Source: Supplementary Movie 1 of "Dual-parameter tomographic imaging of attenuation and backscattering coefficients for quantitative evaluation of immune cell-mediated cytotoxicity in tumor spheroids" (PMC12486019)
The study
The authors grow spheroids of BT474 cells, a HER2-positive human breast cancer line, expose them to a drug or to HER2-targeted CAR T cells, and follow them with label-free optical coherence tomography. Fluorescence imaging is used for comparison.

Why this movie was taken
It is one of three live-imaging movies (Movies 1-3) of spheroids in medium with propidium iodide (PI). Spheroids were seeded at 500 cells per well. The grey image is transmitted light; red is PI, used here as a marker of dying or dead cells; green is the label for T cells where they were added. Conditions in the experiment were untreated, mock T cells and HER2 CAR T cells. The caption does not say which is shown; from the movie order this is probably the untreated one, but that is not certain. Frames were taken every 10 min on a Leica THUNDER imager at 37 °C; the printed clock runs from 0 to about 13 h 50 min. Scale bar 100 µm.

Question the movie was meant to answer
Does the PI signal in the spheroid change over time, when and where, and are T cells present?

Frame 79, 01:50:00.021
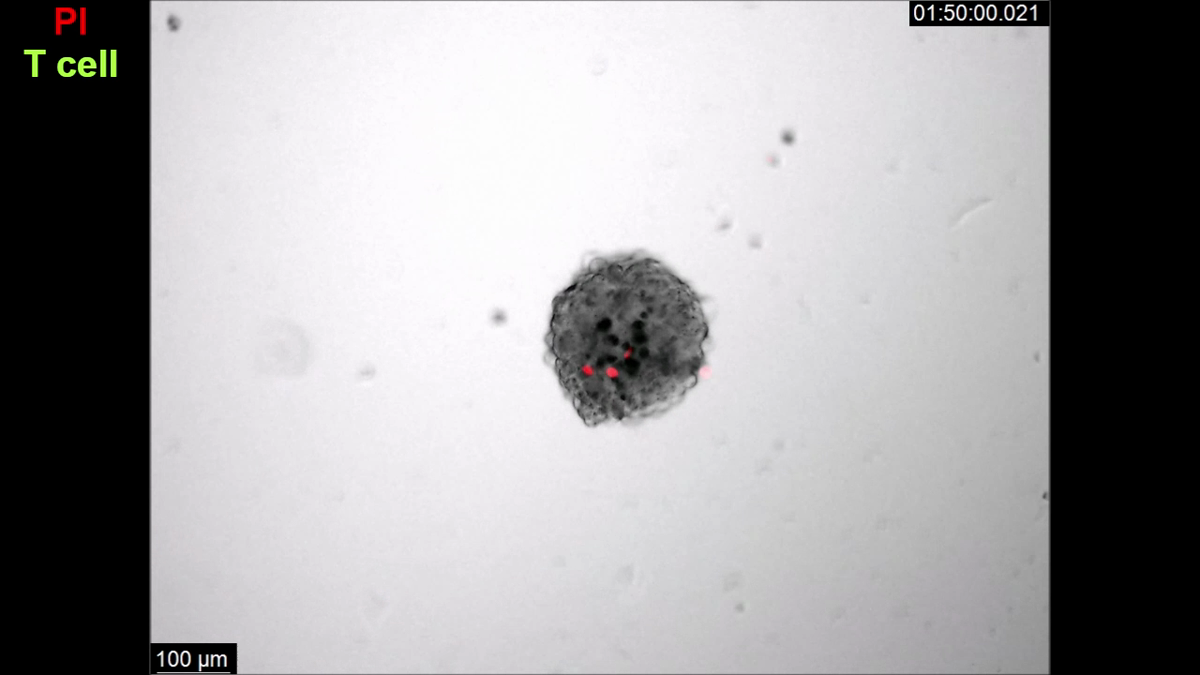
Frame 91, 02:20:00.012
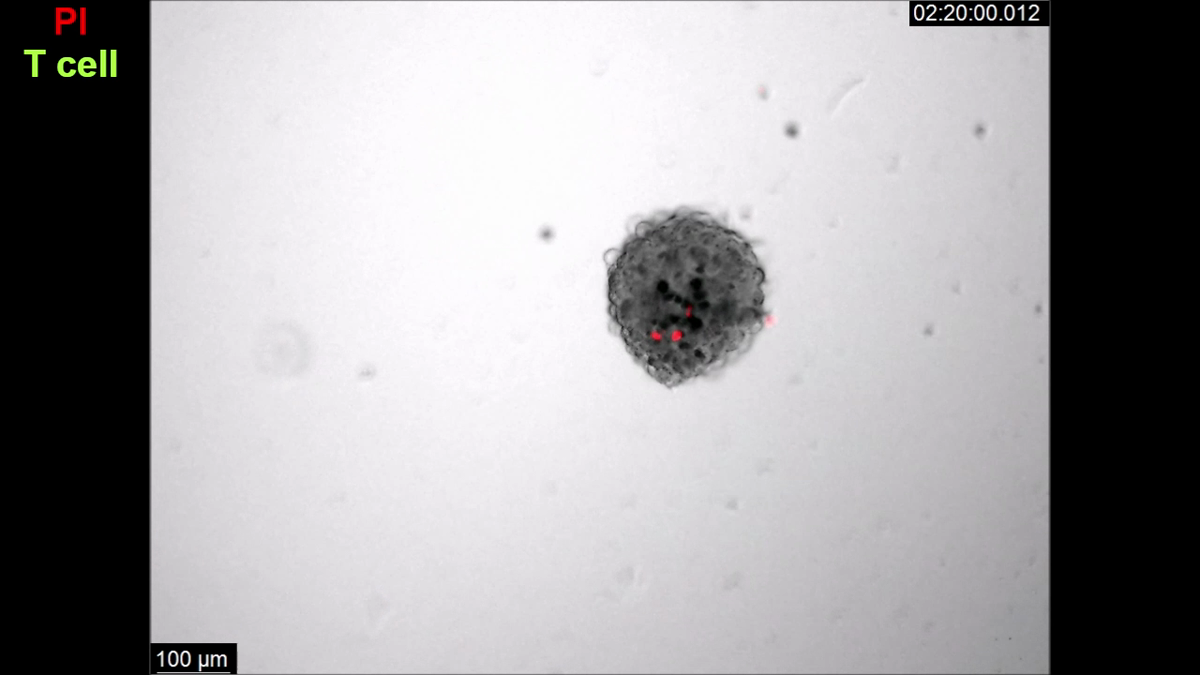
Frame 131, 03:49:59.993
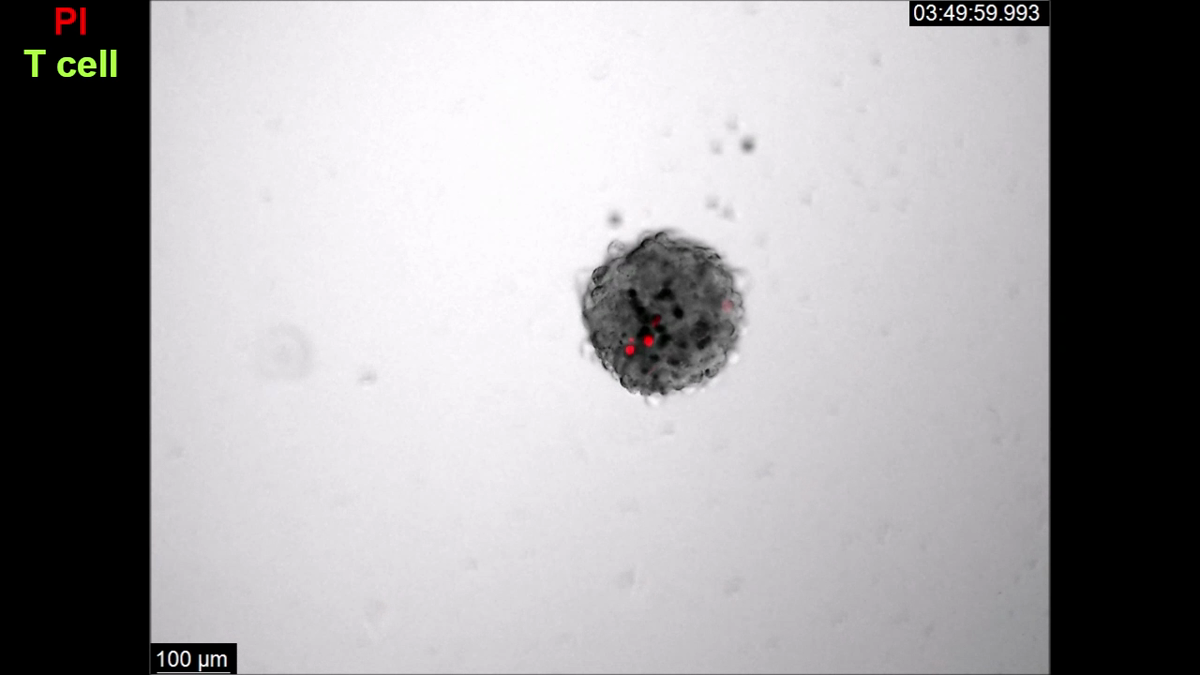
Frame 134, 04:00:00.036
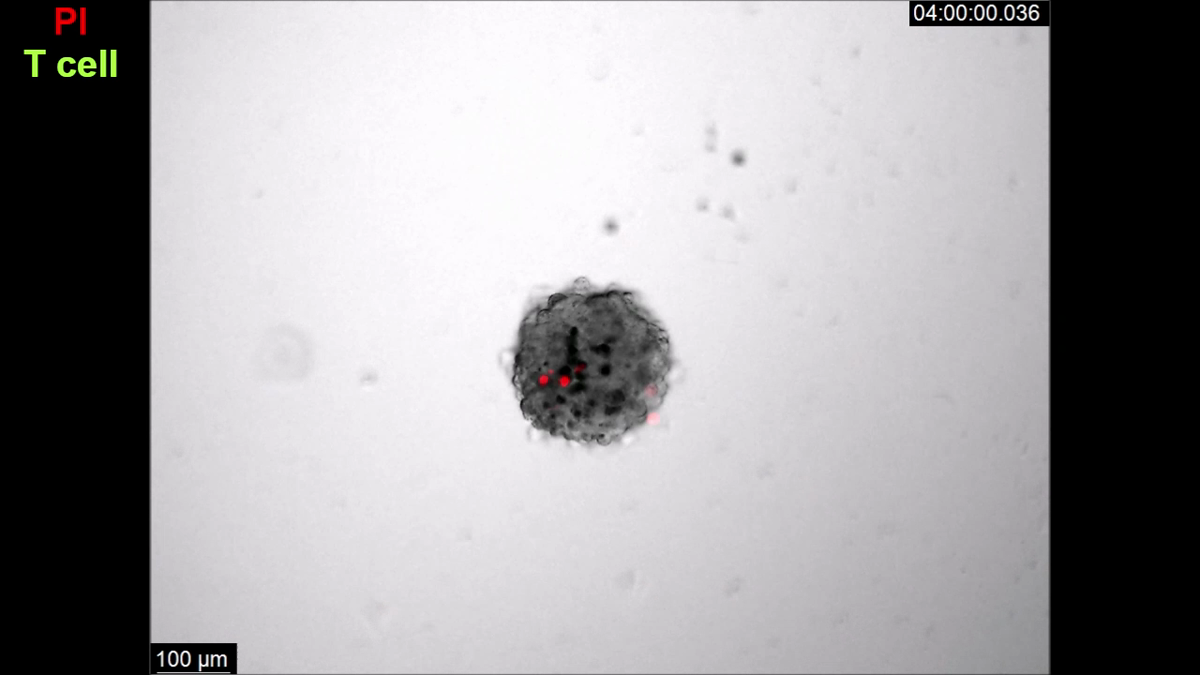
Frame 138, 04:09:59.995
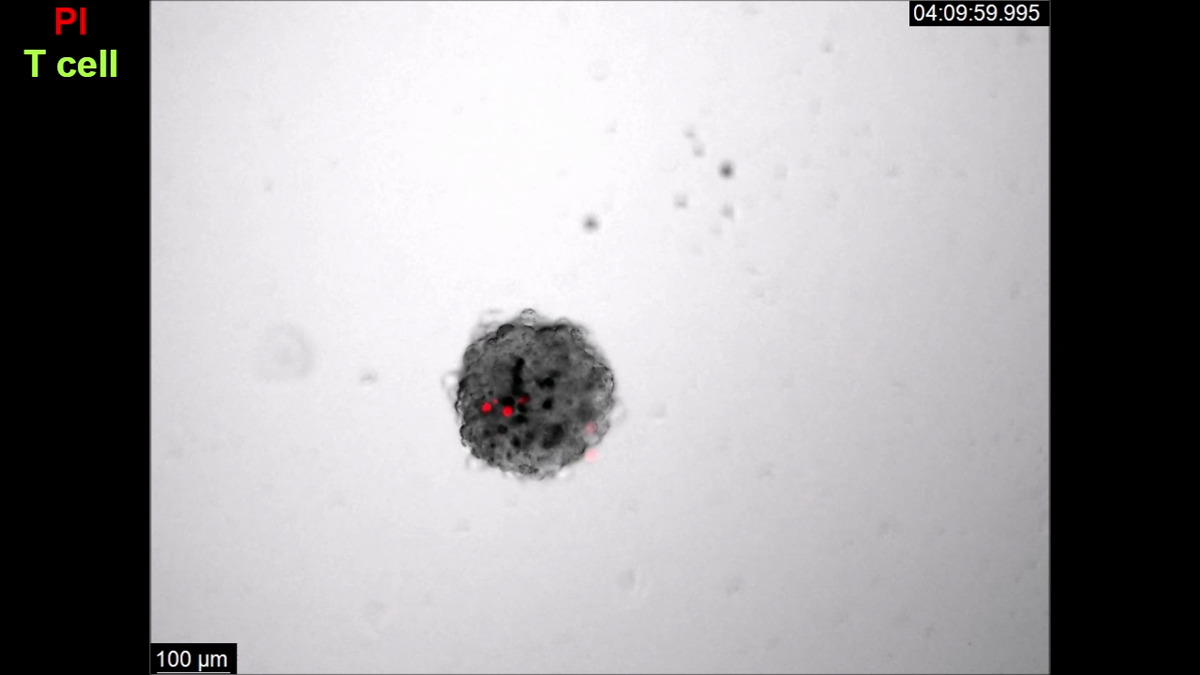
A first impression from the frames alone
The late flank cluster may form where a dead clump from the medium was captured hours earlier. Seen: a PI-positive clump approaches from the medium at 0-20 min and is at or near the rim by 40-70 min. It rides the surface and overlies the spheroid as a faint blurred patch by about 3 h 30. A faint blurred PI patch can be picked out on that side in most sampled frames to about 10 h, widening slowly. The same flank holds one of the strongest PI groups at 11 h 30 to 13 h 50. Notes 3 and 7 treat the patch as passing debris and do not link it to the late group. Inference: the landed dead material may mark or promote local death, for example through released danger signals or oxidised lipids. Equally, the patch may be deep cells dying slowly, or chance overlap. Identity through the rolling between 2 h and 6 h is not secure.

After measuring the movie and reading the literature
Captured dead clump not shown to seed cluster
In one untreated tumour ball a small dead clump sticks to the surface and, hours later, one flank fills with dying cells, but tracking cannot show that the two are linked, and the clump may instead have broken up and left.

The claim needs three links and a causal test. Two links hold, the middle one came out against the claim, and the causal test cannot be run here: there is one captured clump, in one spheroid, and no comparable capture in the two other movies viewed.

The landing is real. The clump arrives at the rim by 0:30 and is carried around it until 2:40 as the spheroid turns.

The last link is also real. A faint blurred PI patch, present from 2:50, moves with internal landmarks for hours. When the spheroid rolls at 5:40-5:50, a rigid three-dimensional fit of the patch and four internal PI marks has 1.03 px error, better than 25 of 25 random placements. The patch widens from about 6 h and merges into the bright flank after 10 h.

The middle link fails. Between 2:40 and 2:50 the bright spot outside the rim is replaced by a fainter one inside the outline, with a jump larger than the rotation. At 4:00 a second rim spot appears with roughly the brightness, size and radius of the original clump; it fragments at 5:00 and is gone soon after 7:10. Treating the clump as this second spot gives 0.68 px error, close to either half alone. Treating it as the patch gives 1.06 px on the same frames, or 1.23 px on all frames, which 3 of 14 arbitrary placements beat. The test is modest: three markers, a spike that had just retracted, no null for the winning fit. Against my reading, the clump would be unseen for seven frames, and the patch is not seen before 2:50. I put clump-equals-patch at about 45%, including any causal version.

Is death enriched there? PI gain around the patch is 66, slightly above the 95th percentile (62) of PI-dark sites, but this is 1 of 5 early foci. The adjacent sector gains nearly as much and the opposite side gains 43. Death rises throughout. The paper plots such a rise in untreated spheroids (Fig. 5G) and shows the bright flank at 12 h (Fig. 5F) without comment in the passages I read.

The simplest account, inferred rather than seen, is a resident dying cell or group rolled into view, while the clump was temporary debris. Loose attachment of dead cells to BT474 spheroids is in print (PMC8744335); contact spread is known for induced ferroptosis (PMC11947162); debris can even promote spheroid growth (PMC8742871). What is new is only one tracked example, with an uncertain link.

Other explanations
(a) The clump is the patch, without causal effect: the spike retracted and pulled it onto the surface, and the second spot is other debris or a newly dying rim cell. About 40%. For: one object out, one in within 10 min on the same side, neither seen elsewhere before or after. Against: 3D fit no better than 3 of 14 arbitrary placements, loss of brightness, angle mismatch.
(b) Captured dead material promotes death beneath it: about 5%. For: patch-site gain is just above the 95th percentile of PI-dark sites (66 against 62). Against: clump identity unproven; the adjacent sector, with little PI earlier, gains nearly as much (60.6 against 63.6); the disc gain at the patch centre (60.9) equals that of a central focus never touched by debris (61.0); 4 of 5 early foci lie inside the dark-site range; n = 1.
(c) A general effect of long imaging in 100 uM PI (light dose, dye) or of position on the well floor drives the late rise, one flank being brightest by chance. Compatible with the best explanation and with (a). Fig. 4C plots untreated spheroids as about 95% viable at 12 h, which looks milder than the late PI here, but the assays differ and there is no no-light control.
(d) Display artefact: unlikely. No red pixel inside the spheroid reaches 250 at the times checked, and other PI spots stay sharp while the patch is blurred. The colour blend compresses signal on bright background, so rim and interior brightness are not strictly comparable; this weakens the brightness arguments in both directions.

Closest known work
Nearest, opened: PMC8744335 (passages): in BT474 spheroids with T cells, dead cells settle on and attach loosely to spheroids and inflate the dead-cell signal. Same: dead material on BT474 spheroids. Differs: no tracking of one clump, no later local death. Left as new: only the hour-by-hour track of one clump and one patch in one untreated spheroid.
PMC11947162 (opened, passages): light-induced ferroptosis spreads to touching neighbours through adjacent membranes. Same: dead cell next to new deaths. Differs: induced death and intact contacts, not landed debris.
PMC8742871 (opened, passages): necrotic debris promotes growth of Ewing sarcoma spheroids, the opposite direction.
PMC11639682 (not opened, abstract): ferroptotic trigger waves at about 5.5 um/min; the patch widens far more slowly.
PMC7048872 (not opened, abstract): breast and prostate cancer cells feed on necrotic debris.
Searches in checks returned no study of late death at debris landing sites on a spheroid.

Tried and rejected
First segmentation caught the image corner and was redone. Block matching across the two rolls gave incoherent vectors and was not used. In-plane rotation alone cannot bridge 2:40-2:50 or 5:40-5:50 (match 0.47, 0.26). A rigid 3D fit bridged the second break but not the first in the direction claimed. A rule that early PI foci attract later PI was tested and rejected: only 1 of 5 foci exceeds the dark-site range, and 'left low' and 'bottom-left' gain 34 and 29 against a dark-site median of 34. Not run: a null for the second-spot fit; replicates with added, pre-labelled dead cells; a no-light control.

